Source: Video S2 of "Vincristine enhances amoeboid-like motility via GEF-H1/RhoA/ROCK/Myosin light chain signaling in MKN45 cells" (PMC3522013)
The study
The authors treat human gastric adenocarcinoma MKN45 cells with anti-cancer drugs (vincristine, paclitaxel, cisplatin or etoposide) and test whether these affect the cells' invasive ability, shape, motility and cytoskeletal signalling. Vincristine depolymerises microtubules.

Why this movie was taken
It is part of the direct observation of cell motility in a 3D environment. MKN45 cells were suspended with vincristine, mixed 1:1 with Matrigel (final 15 µM vincristine, 50% Matrigel) and confined under a coverslip on a glass-bottom dish, with medium containing 10% serum added. A separate movie shows an untreated control. This file is a single panel of differential interference contrast (DIC) images, without fluorescent markers, taken with a ×100 objective at 37°C. Images were acquired every minute for 1 h; playback is 1 h in about 9 s, so many movie frames are repeats or in-between frames. No clock or scale bar is printed, and the time since drug addition is not stated.

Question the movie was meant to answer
What do the shape, surface and movement of a vincristine-treated cell look like over time in a 3D matrix?

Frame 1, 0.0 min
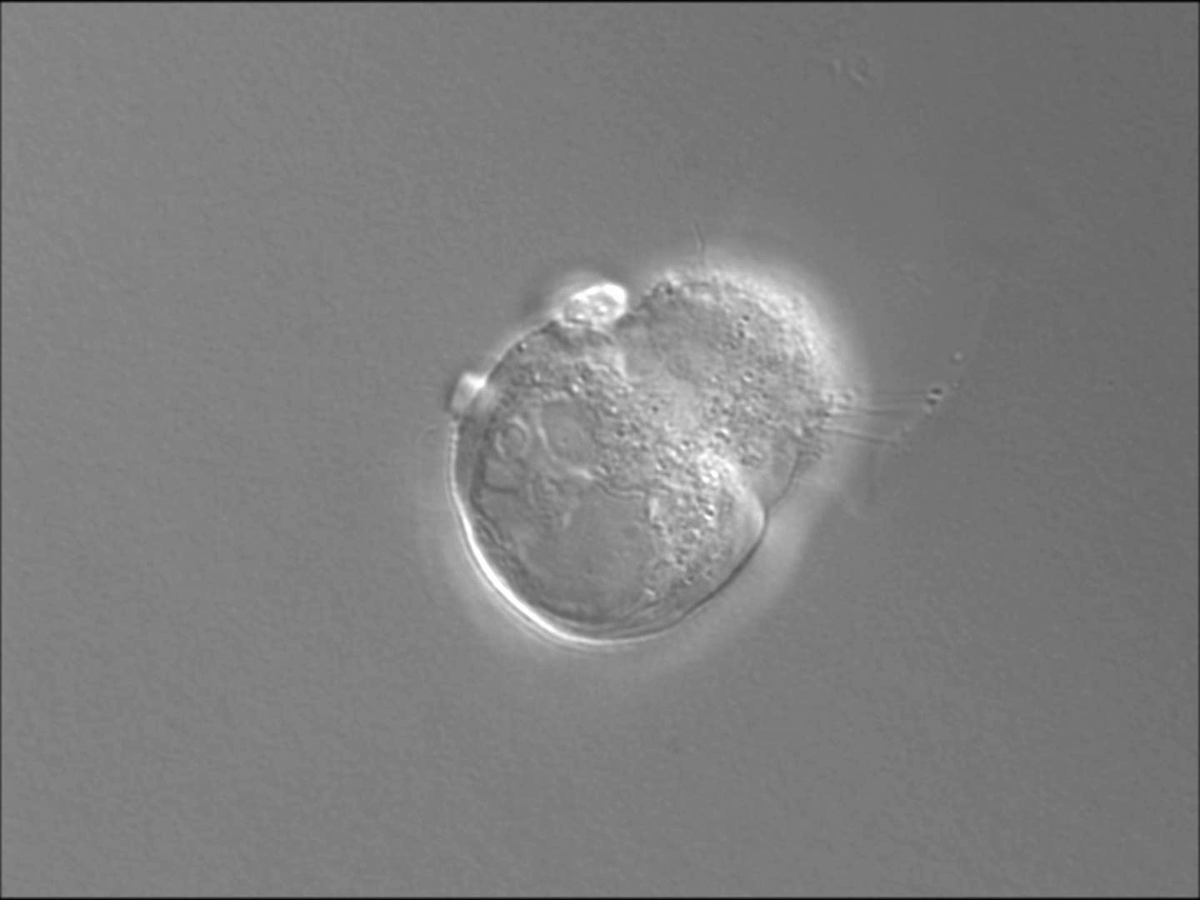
A gastric carcinoma cell embedded in Matrigel, a laminin- and collagen IV-rich gel, shapes and moves itself through a contractile actomyosin cortex under its membrane, adhesions to the matrix, and microtubules that position organelles and restrain contractility. In other cells, losing microtubules releases the RhoA activator GEF-H1, and ROCK then drives myosin II. The raised cortical tension can push cytosol out as blebs where membrane detaches from cortex. The movie asks whether 15 µM vincristine puts an MKN45 cell into such a state, and whether surface activity becomes travel. Unlabelled DIC shows neither microtubules nor Rho activity directly.

At the start, the body is rounded into two broad lobes with a cleft on each side: either one constricted cell or two adherent cells, which this single plane cannot settle. One lobe has a smooth, taut margin and encloses a large clear area, probably nucleus, plus smaller rounded compartments that could be vacuoles or nuclear lobes. Vesicles and granules crowd the region between the lobes. Two small knobs beside the upper cleft and along the flank are probably blebs, though attached fragments are possible. The other lobe sends thin, straight fibres into the gel, probably retraction fibres or filopodia anchoring it. One frame cannot show whether any of these are moving.

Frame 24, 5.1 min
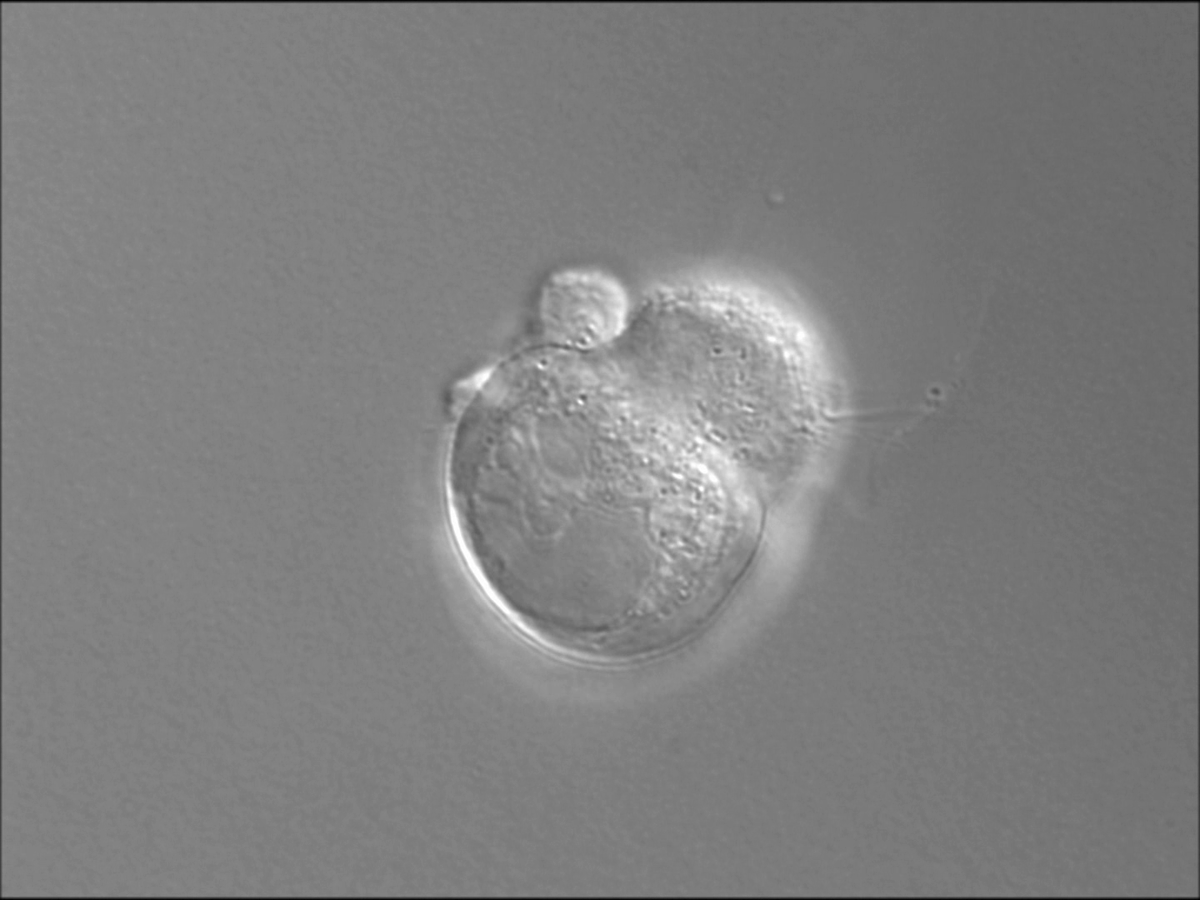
The cell is pushing out a bleb beside the upper cleft: the small flat knob is already clearly larger at 1 min, stands as a dome by about 2 min, peaks near 4 min and then holds its size. Granules at its base suggest it is filled with cytoplasm, which makes the attached-fragment reading unlikely for this one. Probably contractile pressure is driving cytosol through a weak patch of cortex. In other blebbing carcinoma cells expansion is much faster than retraction (PMC7817837), and blebs commonly inflate within about half a minute. Here most of the swelling comes early and the full size is then held, so the local cortex may be slow to rebuild and contract. The flank knob swells modestly, then narrows.

The smooth lobe also bulges outward as the cleft deepens and the granular lobe shrinks slightly. Cytoplasm may be shifting between lobes of one constricted cell, though tilting or a focus change could contribute. One bundle of anchoring fibres remains clear, and the cell has not travelled. Its surface activity is so far local, and without the control movie it cannot be credited to vincristine.

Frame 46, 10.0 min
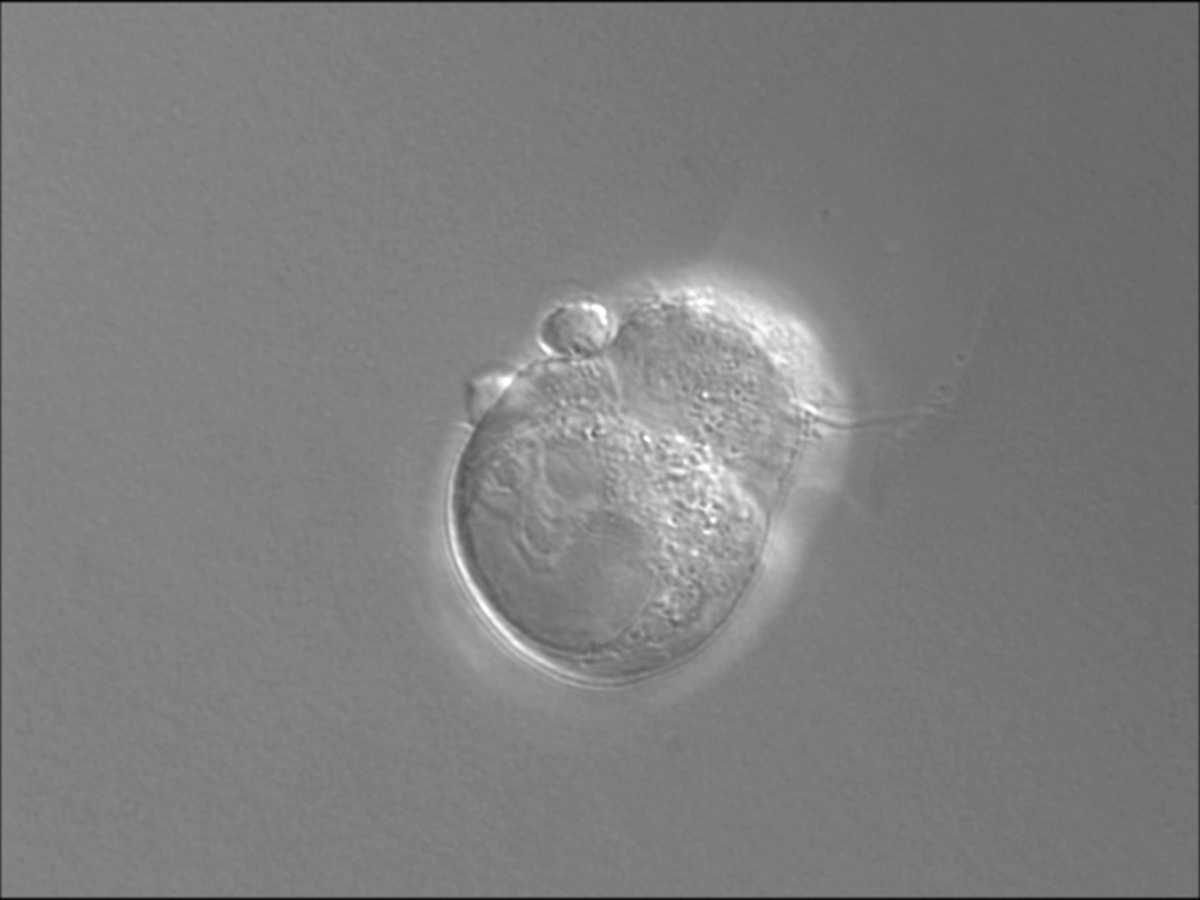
The cell is now retracting the bleb beside the upper cleft. The bleb stays round until about 6.7 min, then shrinks to roughly half its projected area by 10 min. In other cells, actin reassembles beneath a bleb's membrane and myosin II pulls it back; this is probably happening here, slowly. Near 9 min the shrinking bleb carries a small bud that is gone a minute later, perhaps a secondary bleb where pressure broke through an incomplete new cortex. Retraction favours a living, contractile bleb over a passive swelling, and the flank knob persists.

The opposite cleft becomes shallower, reversing part of the earlier deepening, so the constriction is not steadily tightening. A fine line now runs inward from the upper cleft; it could be a cell-cell boundary or a membrane fold. The anchoring fibre ends up slightly bent, perhaps under less tension, though focus also varies. The cell reshapes its surface but still does not travel.

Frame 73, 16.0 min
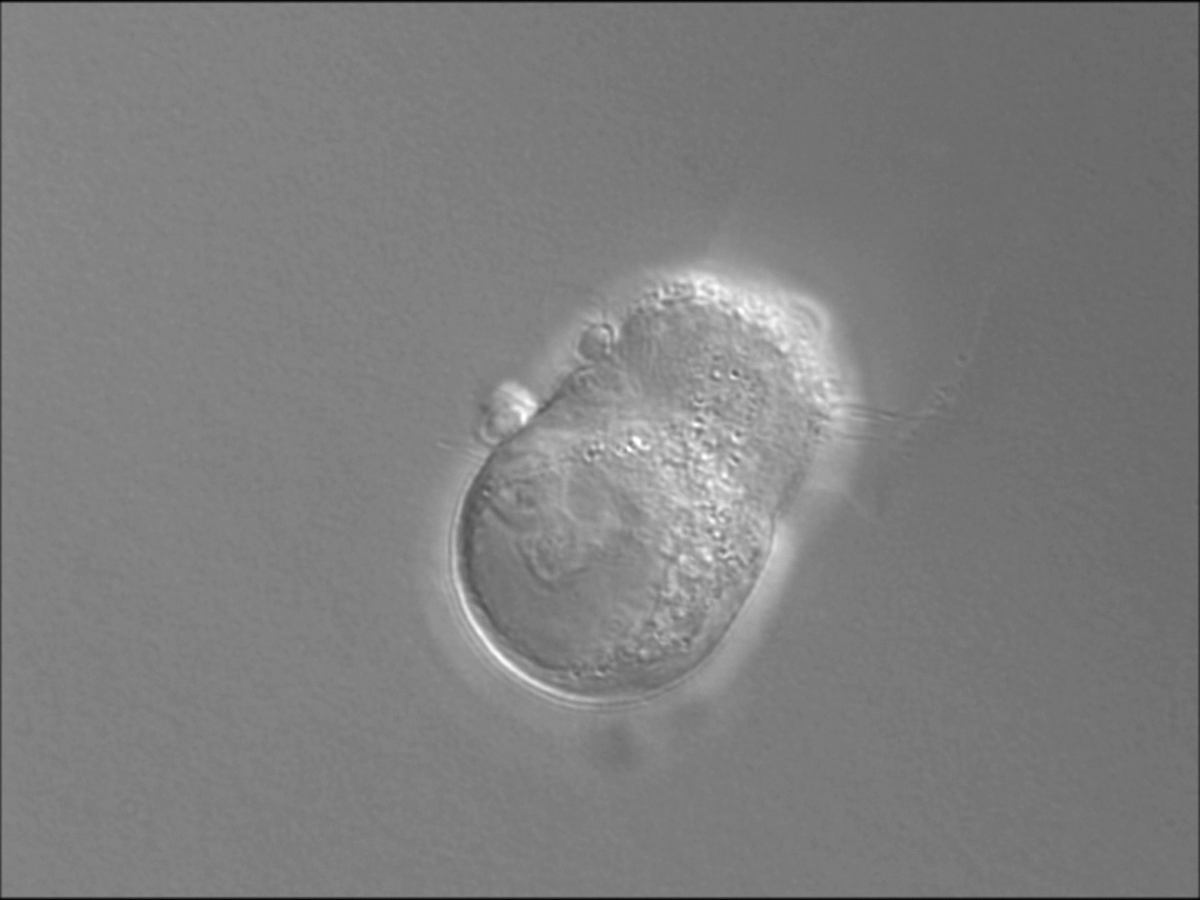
The cell is cycling its blebs: as one retracts, others inflate. The bleb beside the upper cleft carries a pointed bud at about 12 min, rounds up at 13 min and then shrinks steadily to a small remnant by 16 min. It was already present when imaging began, so it has lasted at least 15 min. The flank knob flattens by 12 min and swells again into a lobed, rounded bleb, so it is an active protrusion too. By 15 to 16 min a smooth, granule-poor bulge appears at the outer edge of the granular lobe, probably a new bleb. Retraction at one site may raise pressure that opens weak cortex elsewhere, although independent local cycles would look similar.

The body also elongates as both clefts become shallower and the boundary between lobes fades. Vesicles now extend more continuously across the neck, favouring one constricted cell whose cortex is relaxing there, although a focus shift could blur a cell-cell border. Since the start the long axis has also turned by roughly 10 to 15°: the smooth lobe swings and extends while the side bearing the anchoring fibres stays put. The body therefore pivots and lengthens more than it travels.

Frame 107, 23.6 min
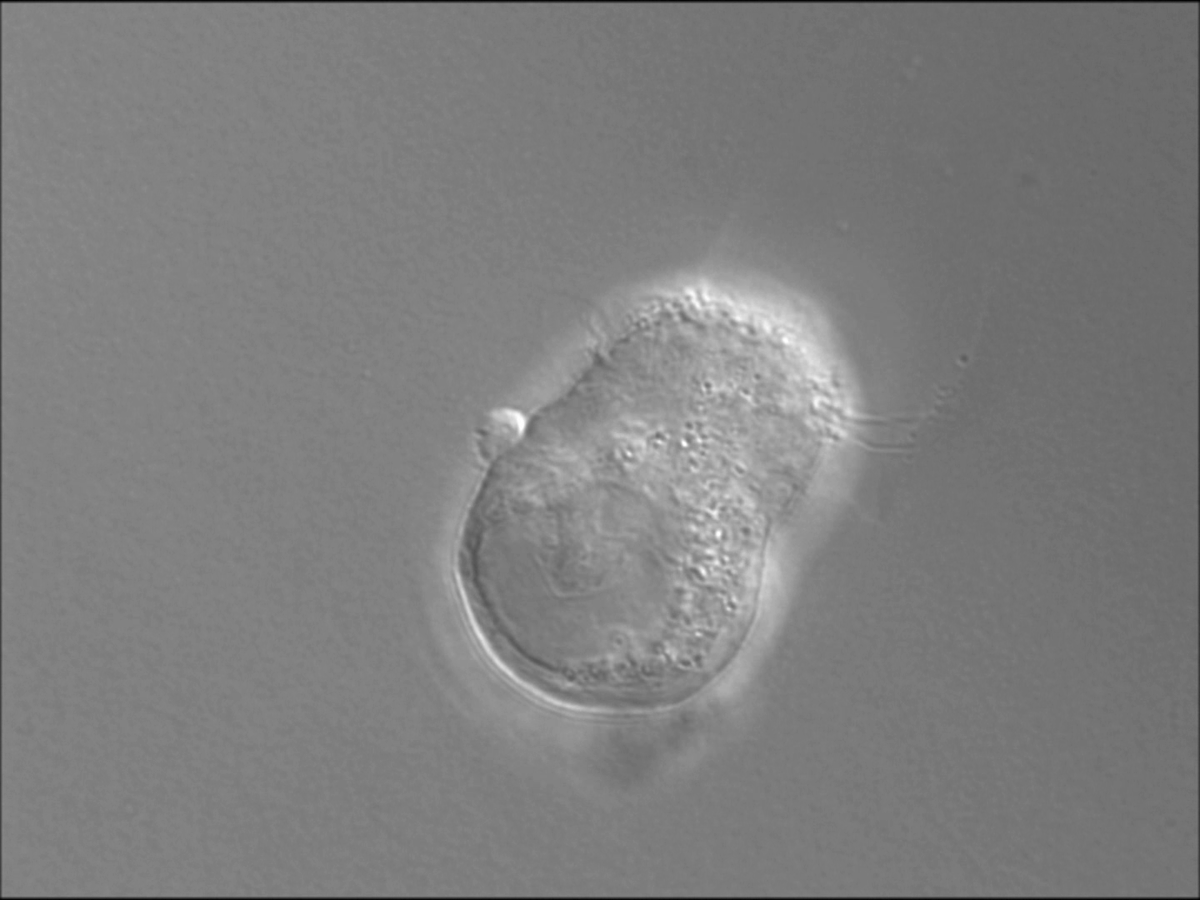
The cell is completing one round of blebbing without moving off. The bleb remnant at the upper cleft disappears by about 20 min, leaving a tuft of fine spikes that were probably actin-rich retraction fibres or membrane still held by the gel as the cortex pulled back. The bulge on the outer edge of the granular lobe also fades over several minutes, while the flank bleb compacts into a smaller rounded knob, so retraction now outweighs inflation in this plane.

The opposite cleft deepens again from about 20 min, so the relaxation inferred earlier was temporary. A granule-poor crescent widens beneath the smooth lobe's lower margin, probably where cytosol has pushed membrane or cortex away from the organelles, although slight rotation could expose it. Blurred material beyond that margin becomes more prominent and may be an out-of-plane protrusion. The anchoring fibres persist, now resolved as separate strands, as the body keeps its place.

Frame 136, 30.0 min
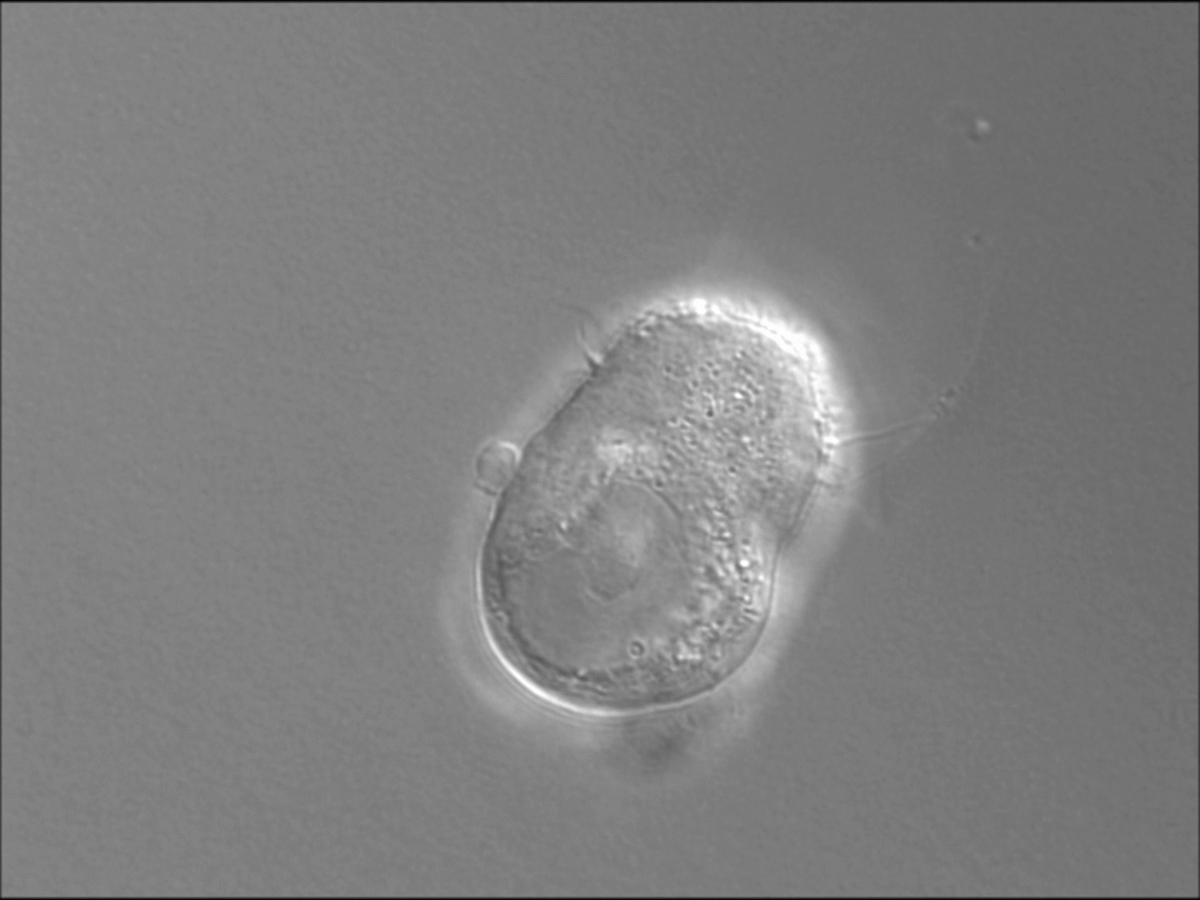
The cell is becoming slightly more compact, with bleb growth nearly paused. The granular lobe's outer edge draws in a little and the smooth lobe narrows on the flank side, most clearly after about 28 min, while the far end of the smooth lobe stays put. This probably reflects cortical contraction, although slight rolling could change the outline similarly. The flank bleb keeps its size but becomes rounder and shifts slightly toward the smooth lobe. Its persistence suggests slow cortical rebuilding, or a narrow neck limiting cytosol return; cortical flow or rolling could explain its shift.

Organelles redistribute too: granules become more evident in the granular lobe and approach the smooth lobe's lower margin, largely filling the former clear crescent. That crescent was therefore transient or an effect of the viewing plane. Anchoring strands give way to one clear, oblique fibre, consistent with its base moving inward while its tip remains held by the gel, although others may have left focus. The cell remodels without sustained travel.

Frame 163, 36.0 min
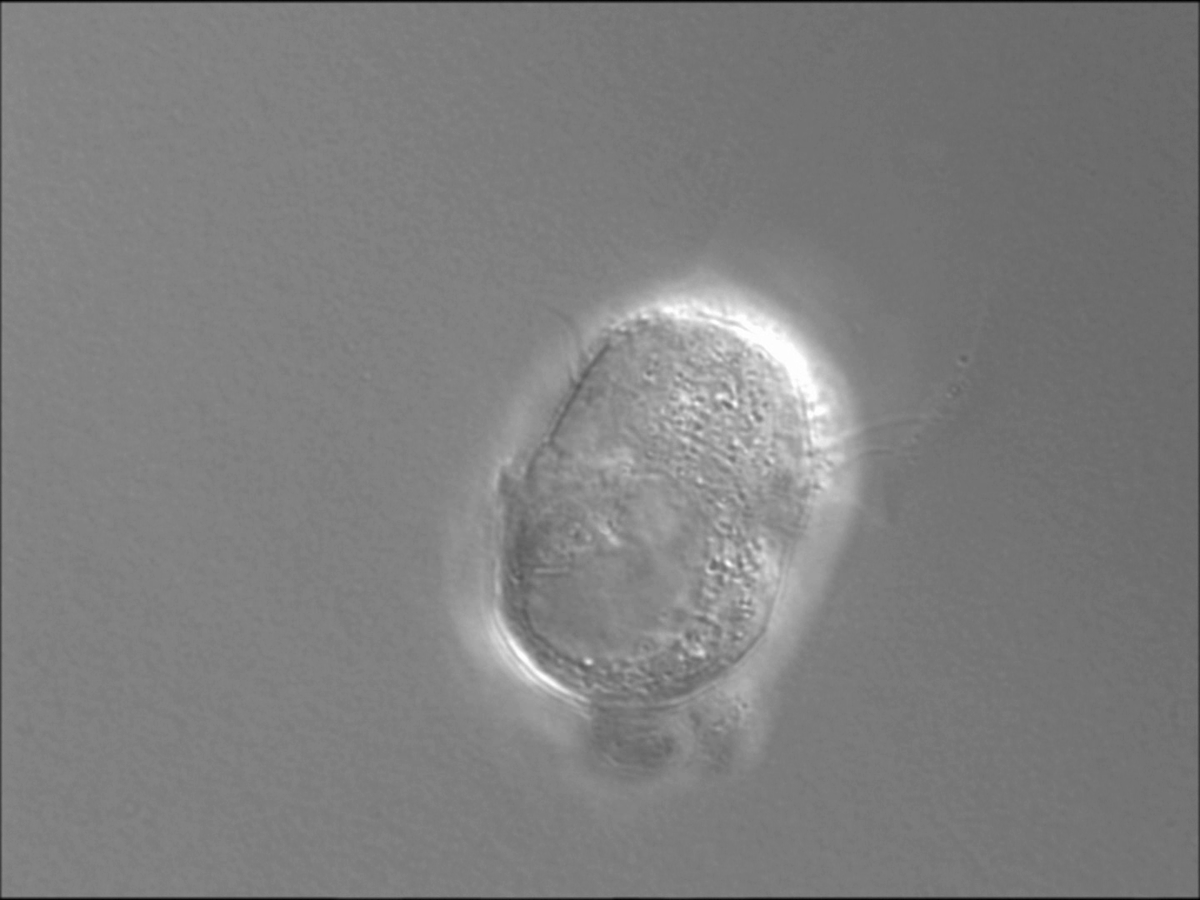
The cell is retracting its long-lived flank bleb while a protrusion at the smooth lobe's far end becomes more prominent. The bleb shrinks slightly until about 33 min, then quickly, leaving a small pointed stub by 36 min. It lasted about 20 min after re-inflating, so its cortex probably did rebuild and contract, only late; part of the final loss could be the bleb leaving focus.

Beyond the smooth lobe, the blurred material resolves into two rounded lobes, one containing granules. This supports the earlier idea of an out-of-plane protrusion and suggests cytoplasm-filled blebs. The focal plane also drifts, as the nuclear outline blurs, so their growth is uncertain.

The opposite cleft becomes shallower again and the flank straightens, making the body more oval. The long axis also turns again, by roughly 5 to 10° in these six minutes, as the free flank of the smooth lobe draws inward while the strand-bearing side holds its place. Asymmetric contraction or rolling against the tethers could produce this. Granules remain continuous across the neck, still favouring one reshaping cell. At least two anchoring strands are visible again, so the single fibre earlier was partly a focus effect. The cell pivots without travelling far.

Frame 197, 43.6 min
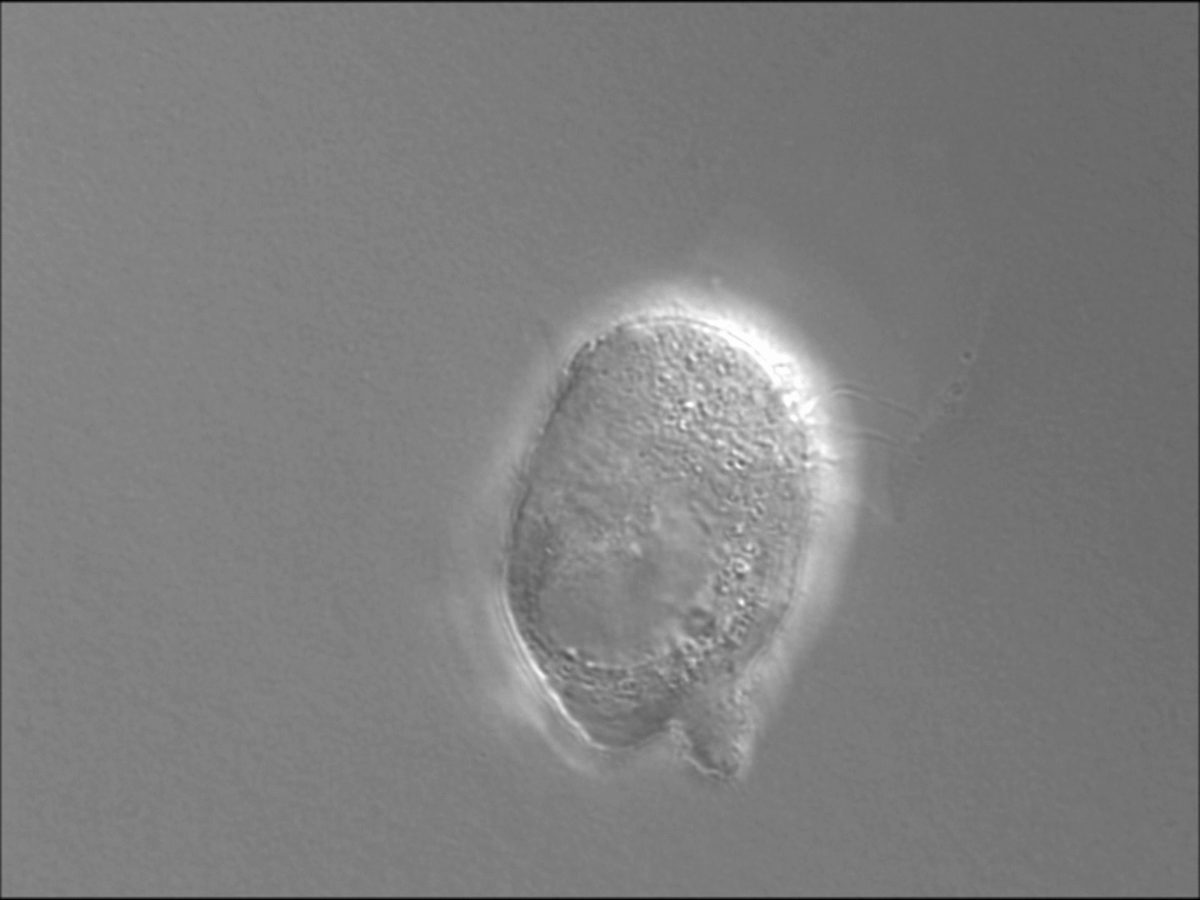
The cell is drawing one far-end bleb back into the main body. At 36 min a curved body margin still separates it from the smooth lobe. From about 37 min that margin is interrupted beneath the bleb, its pinched shoulder straightens, and by 43 min it is a broad, tapering extension with granules at its base. The cortical constriction at its neck has probably relaxed, letting cytoplasm pass, although rolling or focus drift could also expose the connection. This confirms that the bleb is attached to this cell. Its tip withdraws by about 4% of the body length between 37 and 43 min, so the bleb is reabsorbed as it broadens and drives no travel. Its neighbour does the opposite: between about 40 and 43 min it lengthens into a narrow, rough-edged projection, by up to 8% of the body length, and the notch between them sharpens. Cytosol displaced from one bleb could help fill the other, but separate cycles or focus would look alike.

The flank stub is absorbed by about 38 min and the opposite cleft is nearly gone, strengthening the one-cell reading. The anchoring strands arch most clearly at 42 min and are straighter again at 43 min, while their beaded outer ends stay put, suggesting a passing fall in tension. The long axis turns only slightly.

